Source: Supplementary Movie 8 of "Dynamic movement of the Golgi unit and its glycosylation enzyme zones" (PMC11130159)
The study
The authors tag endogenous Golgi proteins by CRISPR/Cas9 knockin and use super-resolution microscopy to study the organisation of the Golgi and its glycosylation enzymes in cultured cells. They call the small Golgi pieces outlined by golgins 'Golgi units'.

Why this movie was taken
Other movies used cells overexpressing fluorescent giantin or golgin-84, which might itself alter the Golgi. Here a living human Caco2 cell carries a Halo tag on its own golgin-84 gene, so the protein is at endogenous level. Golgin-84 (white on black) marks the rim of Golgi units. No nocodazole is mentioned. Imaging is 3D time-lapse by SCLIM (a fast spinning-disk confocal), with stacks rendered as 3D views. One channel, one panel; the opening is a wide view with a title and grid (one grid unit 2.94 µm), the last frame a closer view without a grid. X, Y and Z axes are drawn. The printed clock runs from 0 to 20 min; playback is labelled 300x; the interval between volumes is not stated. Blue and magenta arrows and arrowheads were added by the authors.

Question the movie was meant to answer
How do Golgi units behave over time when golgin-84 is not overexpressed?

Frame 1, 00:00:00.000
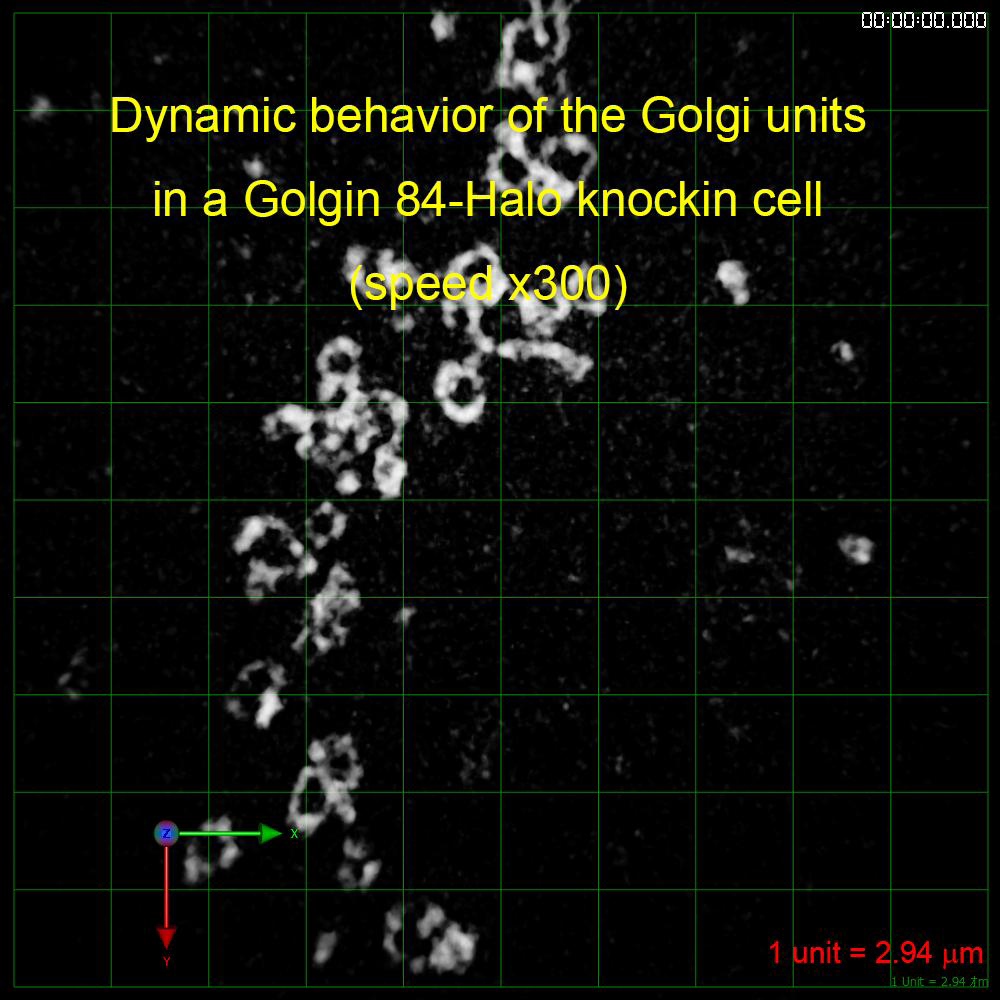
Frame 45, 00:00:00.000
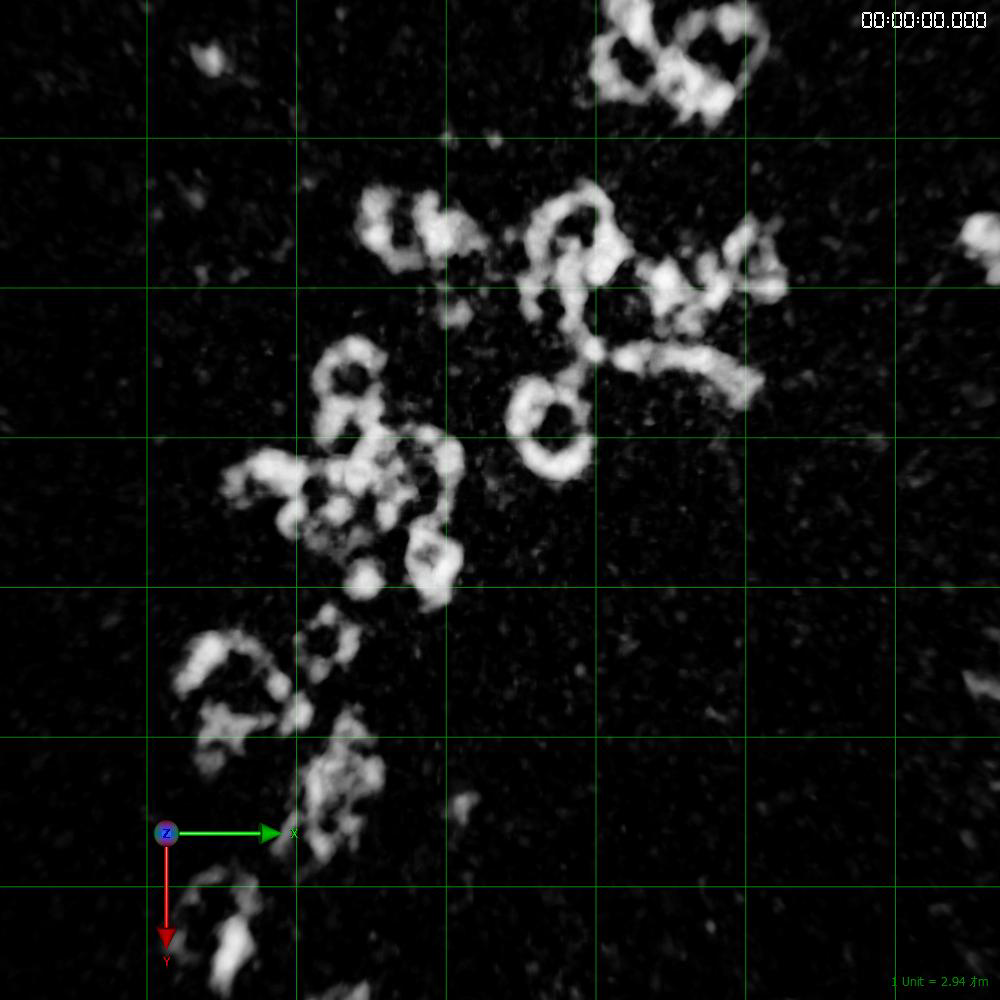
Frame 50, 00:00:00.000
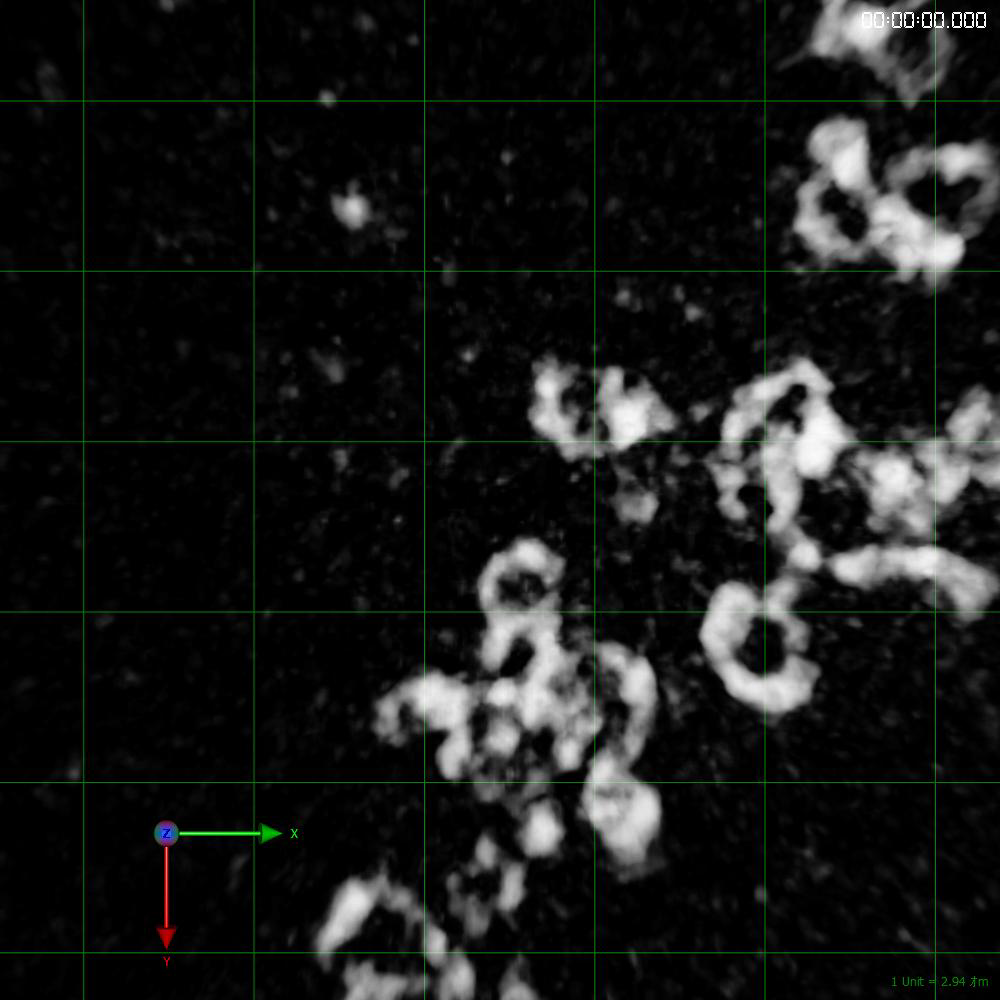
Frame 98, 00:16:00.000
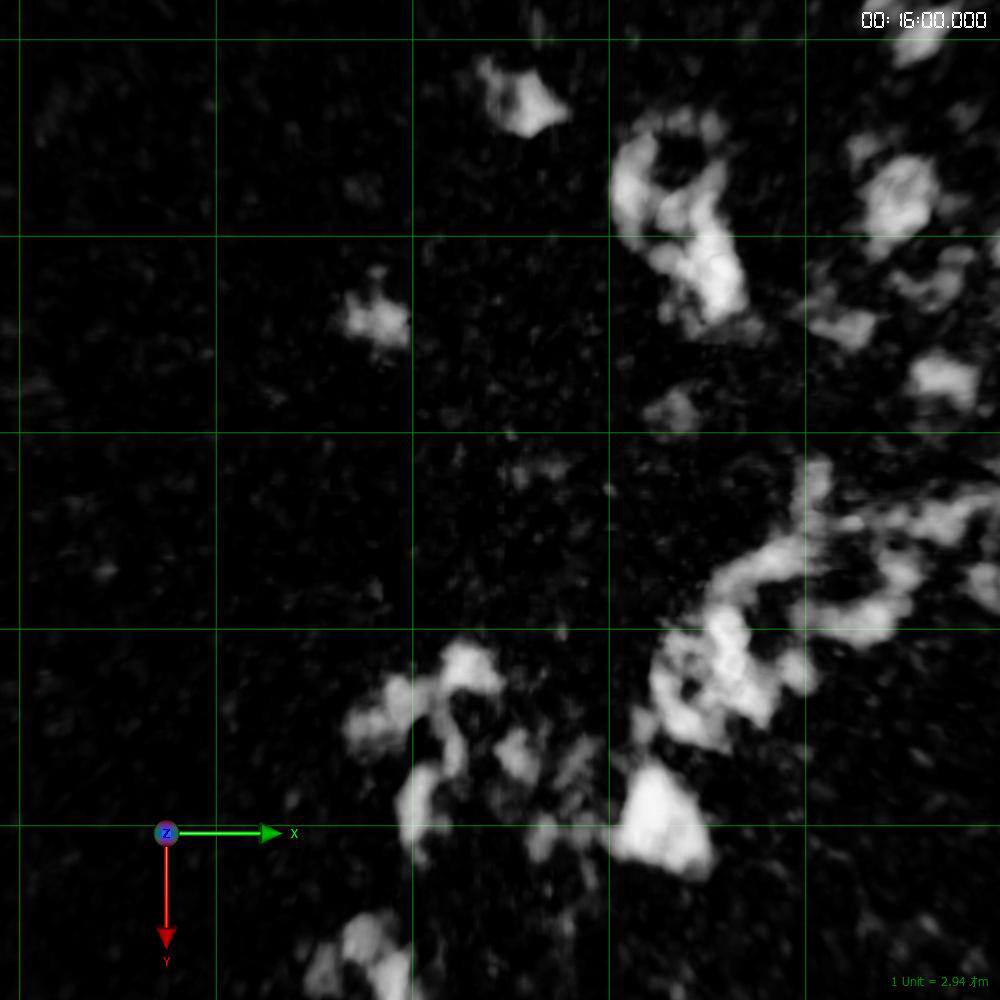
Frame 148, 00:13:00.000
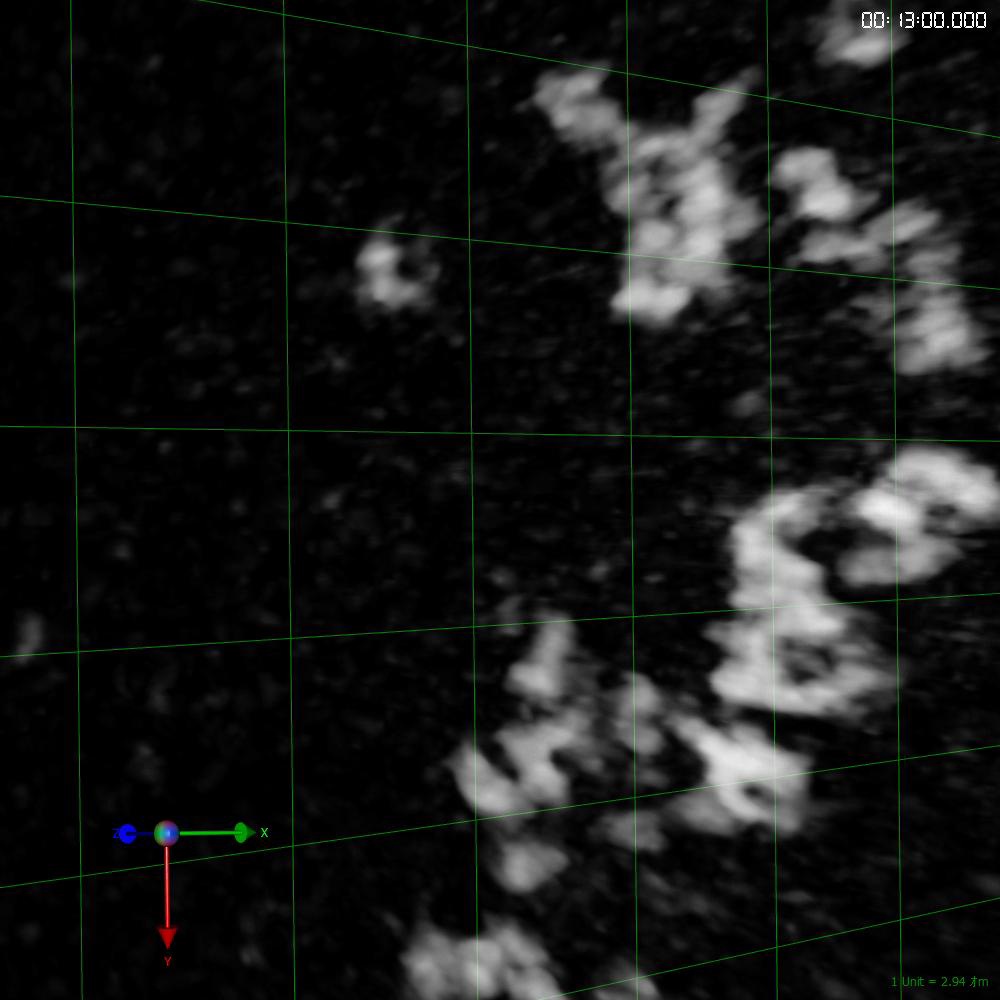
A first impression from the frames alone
Fused ring is about twice as wide as a single unit, as if rim length rather than membrane area added up. The frames show typical units about 1.5 µm across and a product nearly 3 µm wide at 15 min, with small golgin-84-positive struts inside it. By geometry, joining two 1.5 µm circles end to end gives a circle about 3 µm wide, whereas merging two filled discs of conserved area gives about 2.1 µm. The inference is that rims may open and splice while the golgin-84-positive edge is conserved. The enclosed face would then have to be hollow, fenestrated or filled from elsewhere. The acceptor was already larger and folded, so the match could be coincidental.

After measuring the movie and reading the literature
Wide fused Golgi ring still shows inner struts
One Golgi piece marked as freshly fused (1 event, 1 time point) looks about 2.6-2.9 µm wide with struts inside, but it is only about 1.5 times a typical ring, its parent was already that long, and the images cannot show that two rims joined end to end.

First, what could not be shown. Deciding whether rim length or membrane area is conserved needs raw 3D volumes and many fusions; here there is one marked event in one volume, in a rendered single-channel movie. A second angle did not confirm my two-loop reading, and a second fusion in Movie 5 was inconclusive.

Golgin-84 marks the edge of Golgi cisternae, so a unit looks like a ring. The reader saw a ring nearly 3 µm wide just after a marked fusion and proposed that two rims had opened and joined. The large object is real: 2.87 by 2.83 µm at a fixed threshold, 2.6 µm at half maximum. But the frames are one held volume, and rings measured the same way have a median outer diameter of 1.77 µm, so it is about 1.5 times as wide, not twice. By outer edge it lies near the area prediction; by rim midline it lies between the two. The parents were not median units: the acceptor was 2.6-3.4 µm long in 11 of 12 earlier volumes. Against that, compared with the last volume before attachment its equivalent diameter rose 1.38 times.

The struts inside are also real. Two holes are present at 14 and 15 min in all ten settings, which fits neighbouring loops with material still between them. In the tilted view at most one hole is found, and the smaller hole could be a fenestra, so this reading gets about 50%.

In Movie 5, one fusion sampled every 3 s, full rim conservation should lengthen the outline by roughly 2.6 µm. The median change was -0.2 to -0.7 µm with tubules masked out and +0.85 to +1.05 µm with them kept. No setting's median reached the full gain, but the sign depends on the mask; it is weak evidence only.

The source paper already reports units of 1-3 µm, fusion into larger units, and partitions that come and go. Fig. 4b places 2.9 µm within the usual spread, and Movie 4's schematic draws fusion as loss of a shared partition. Supplementary Fig. 6, on these knockin cells, was not available. A dark centre is expected of a rim protein (PMC6294550).

Verdict: a wide ring with struts, seen once; 'twice as wide' is overstated; rim splicing is not supported, nor strictly excluded. The event fits what the paper describes. The speculation left, from one event, is that surplus edge leaves as cut-off tubules (8%).

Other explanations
1. Ordinary complete fusion with roughly additive area, struts being folds or fenestrae (20%). For: outer diameter 2.57-2.60 against 2.50 predicted from median units; only one hole in the tilted view. Against: parents were not median units; projected area is unstable.
2. Unfolding or turning of the acceptor alone (15%). For: parent Feret already 2.6-3.4 µm, size falls again at 16 min. Against: signal and area are higher at 12-15 min than in most earlier volumes.
3. Overlap of units at different depths (10%). Against: tilted width falls from 191 to 154 px (0.80) with grid pitch about 0.71 and no split into two bodies. An offset below about 0.5-1 µm is not excluded.
4. Rim splicing with conserved edge length (5%). For: wider than a typical ring; midline above the area prediction; Movie 5 outline including tubules does grow by about 1 µm. Against: the 1.5 and 3 µm sizes do not hold, struts remain, size does not last, full gain not reached in Movie 5.
A dark centre does not require a hollow face: golgin-84 is a rim protein.

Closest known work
PMC11130159 (source, opened): nearest. Same fusion into larger units, same partitions, same size range. What is left: a rim-length against area comparison, which these data cannot settle.
PMC6294550 (opened in part): giantin and golgin-84 mark the cisternal rim as rings, enzymes fill the interior; mean giantin ring 950 nm in nocodazole mini-stacks. Explains the dark centre; the passages read have no fusion measurement.
PMC6732663 (opened in part): giantin knockdown cisternae about 1.5x longer by EM, attributed to lateral fusion. Fixed cells; the passages read have no rim conservation test.
PMC3605407, PMC3299685, PMC5462544 (search abstracts only): golgin and cisternal shape work; not opened.

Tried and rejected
Movie 5 'perimeter flat, 7.4 to 7.7 µm': withdrawn as a firm result, because 12 mask settings give medians of 7.1-7.9 before and 6.4-8.8 after. In the later window (from frame 73) outlines were up to 1.4 µm longer than before, area also rose (2.7 to 3.0 µm2 at threshold 35, opening 22).
Parent signal or skeleton sums: rejected, they vary too much between minutes (signal 369-830, skeleton 4.5-14.6 µm), and opacity rendering is not linear.
Fixed-threshold components merge neighbours. A radial profile of frame 58 was wrongly centred and discarded.
Second marked fusion in Movie 8: crowded and changing topology each minute, not scored. Movie 4 fusions not measured because of arrows and crowding. Literature searches on rim/area models found no direct test.

